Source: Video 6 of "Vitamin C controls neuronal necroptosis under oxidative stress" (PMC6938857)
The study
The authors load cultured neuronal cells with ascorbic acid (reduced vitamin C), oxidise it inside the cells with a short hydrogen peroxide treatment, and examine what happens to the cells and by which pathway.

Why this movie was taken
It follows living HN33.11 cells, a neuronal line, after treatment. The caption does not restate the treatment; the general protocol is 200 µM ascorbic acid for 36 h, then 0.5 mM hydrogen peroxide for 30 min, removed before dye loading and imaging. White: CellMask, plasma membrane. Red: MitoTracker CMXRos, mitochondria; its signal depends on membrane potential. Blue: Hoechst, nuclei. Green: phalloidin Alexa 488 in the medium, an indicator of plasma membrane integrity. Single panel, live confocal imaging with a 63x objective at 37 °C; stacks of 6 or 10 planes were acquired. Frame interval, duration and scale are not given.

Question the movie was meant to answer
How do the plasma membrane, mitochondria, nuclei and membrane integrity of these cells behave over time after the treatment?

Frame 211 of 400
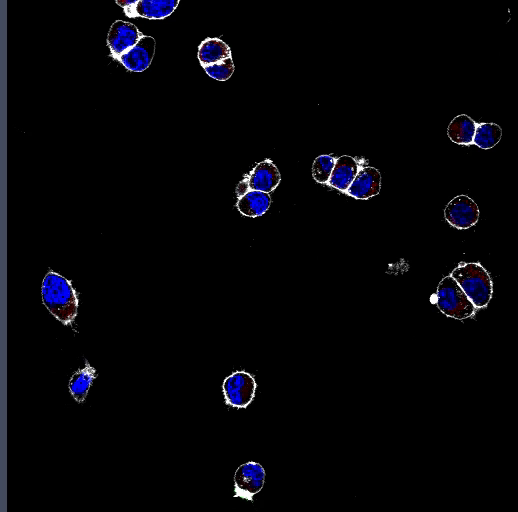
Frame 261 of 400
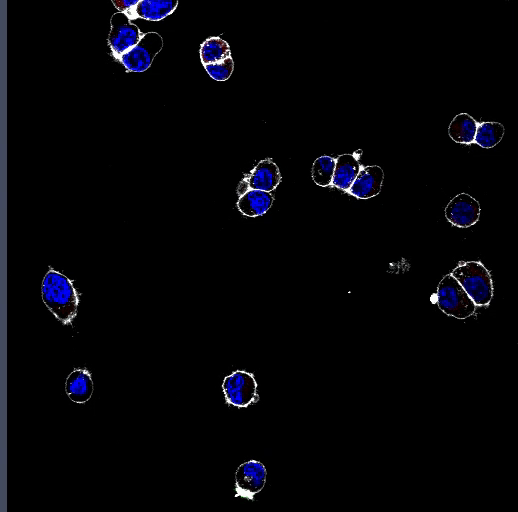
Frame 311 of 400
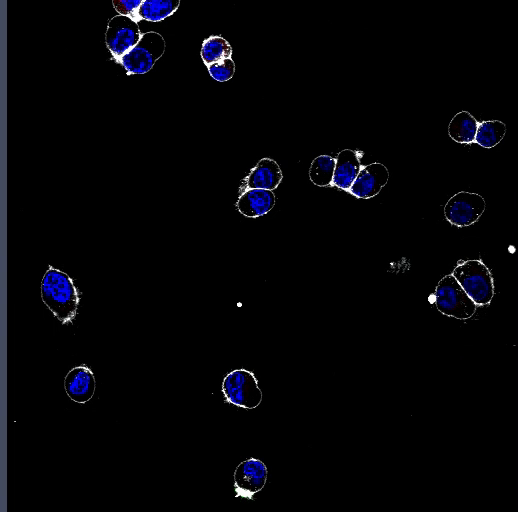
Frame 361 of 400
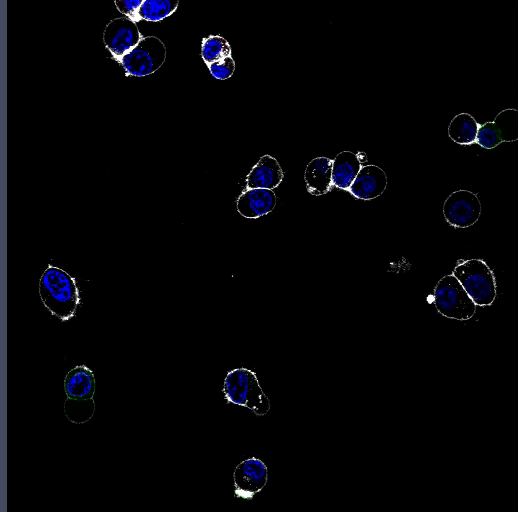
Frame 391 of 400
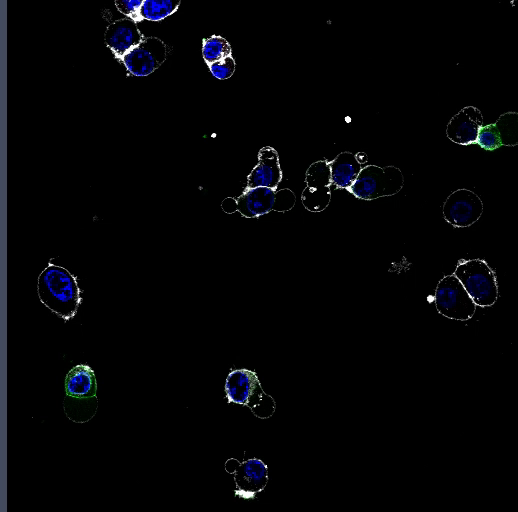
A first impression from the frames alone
The bleb inflates, merges, crumples with bright CellMask beads, then a second bleb grows beyond it. A small bleb forms by 261-279, widens into the cell body by about 311, and remains smooth to 335. At 346-361 its wall crumples and carries bright CellMask beads, and a thin-walled bleb extends beyond them while the section keeps enlarging. Crumpling means excess membrane or briefly lower pressure. The beads could be local leak and repair, shed or folded membrane, or attempted actin reassembly. ESCRT-dependent membrane shedding is known in other lytic death programmes, but no marker here reports it.

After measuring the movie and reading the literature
Dying cell's bubble buds again past bright dots
In a dying cell, a smooth membrane bubble gained bright membrane dots at or just inside its old edge and a thinner bubble swelled past them; similar marks lay near the old edge in five of nine cells that put out a late bubble in this movie.

Three tests that would settle the mechanism cannot be run here: an actin reporter before leak, the full z-stack, and an ESCRT or annexin marker. What follows is order and position, not cause.

The lone cell does most of what the first reader saw, without crumpling. The movie has only 40 images, each held ten frames, so smooth to beaded is a single step, probably about six minutes (inferred from Fig. 5C labels). A small bleb appears at image 27, merges with the body and stays smooth through image 34. At image 35 eight bright CellMask dots lie at and inside its old edge, against none or one in the four images before. From image 37 a thinner second bleb stands beyond them. The section never shrinks, 1329 to 1654 pixels, so collapse or falling pressure has no support. Phalloidin is clear at image 37.

Counting the whole field, nine cells put out a late bleb or bulge. Five have dots or a bright line near the old edge, one is unclear, three have none (by eye, not blinded). Six cells clearly leak; all six have a late bleb before or in the same image, but dots precede clear leak in only three. The dots are common here but not required. Only the lone cell shows the full sequence from small smooth bleb to second bleb.

The best reading is that the membrane breaks away through an older, cortex-backed edge and a barer bleb inflates, leaving membrane pinned behind. Indirect support: after dye entry an actin-positive septum or arc stands at the base of dim late blebs in one HN33.11 cell, two N2a cells and one cortical neuron. Against it, the HN33.11 cell with the arc has no dots, the neuron has no new dots, most N2a cells leak without a large bleb, and a septum might form after the breach. Internal vesicles or a bleb entering the section remain possible; added CellMask signal at image 35 fits either. ESCRT shedding has no direct evidence.

The paper reports phalloidin-permeable bubbles and prints this cell's final bleb with neck dots; I found no description of the stages. The images of Figs. S3 and S6 could not be opened. Secondary blebs and wrinkled membrane on re-formed cortex are known from bleb modelling, and terminal balloons from necroptosis. This is a modest new case of known behaviour.

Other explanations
1. Internal vesicles moved into the bleb, stained by CellMask perhaps through an early leak: 18%. For: Video 5 cells fill with white vesicles around leak; row-left had internal puncta from frame 261; some beads lie 6-10 px inside. Against: in the lone cell beads precede the diffuse CellMask haze, which is flat to t36, and some stay fixed.
2. Out-of-plane geometry (a second bleb or crinkled top entering the section): 12%. For: one displayed plane and white signal rises at t35. Against: steady outgrowth over t35-40, no field-wide focus jump, and Fig. 5C at 330 min shows the final bleb with one or two neck dots. Not excluded.
3. ESCRT-type repair or shedding: under 5%. Nothing seen leaving the beaded site and the cell leaks anyway; no marker, so not excluded.
4. Floating particles: under 2%. Beads appear together inside the contour; floating particles are larger blobs that differ between images.
5. Pressure drop with wall collapse: under 5%; area rises at every step.

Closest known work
Nearest opened: PMC4632591, a bleb model in which a re-formed cortex wrinkles the membrane and secondary blebs arise by delamination. Same elements; there a contracting primary bleb raises pressure and the next bleb forms somewhere on the cell, here the second bleb grows out through the first and no retraction is seen.
PMC6294780 (opened): balloon-like blebs at loss of integrity in necroptotic and pyroptotic macrophages; same terminal balloon, no bead stage in the passages read.
PMC6938857 (source, opened): same cell and bubble.
PMC9622947 (opened): review of ESCRT-III puncta and vesicle removal; no such marker or shedding here.
PMC6551822 (opened): necroptotic bodies of 0.2-0.8 um, not attached blebs.
PMC5501695, PMC12699424: abstracts only.
Left as new: only the order smooth bleb, beads at old edge, second bleb beyond, in these dying neuronal-line cells.

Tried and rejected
Crumpling or deflation: rejected by area and solidity. Floating debris: rejected by position and persistence. Global focus shift: rejected by other boxes, though one box fell to 0.90. Beads as a general warning before leak: dropped, 3 of 6 leaking cells only. Beads as phalloidin-positive actin: not established, white CellMask masks green. Generic bead mask counts thick wall before t30; only the t31-34 to t35 change is used. Top-left pair: 76 green pixels at t40, borderline, not counted as leaking. Seven searches gave no bead-then-rebleb description: a limited search.

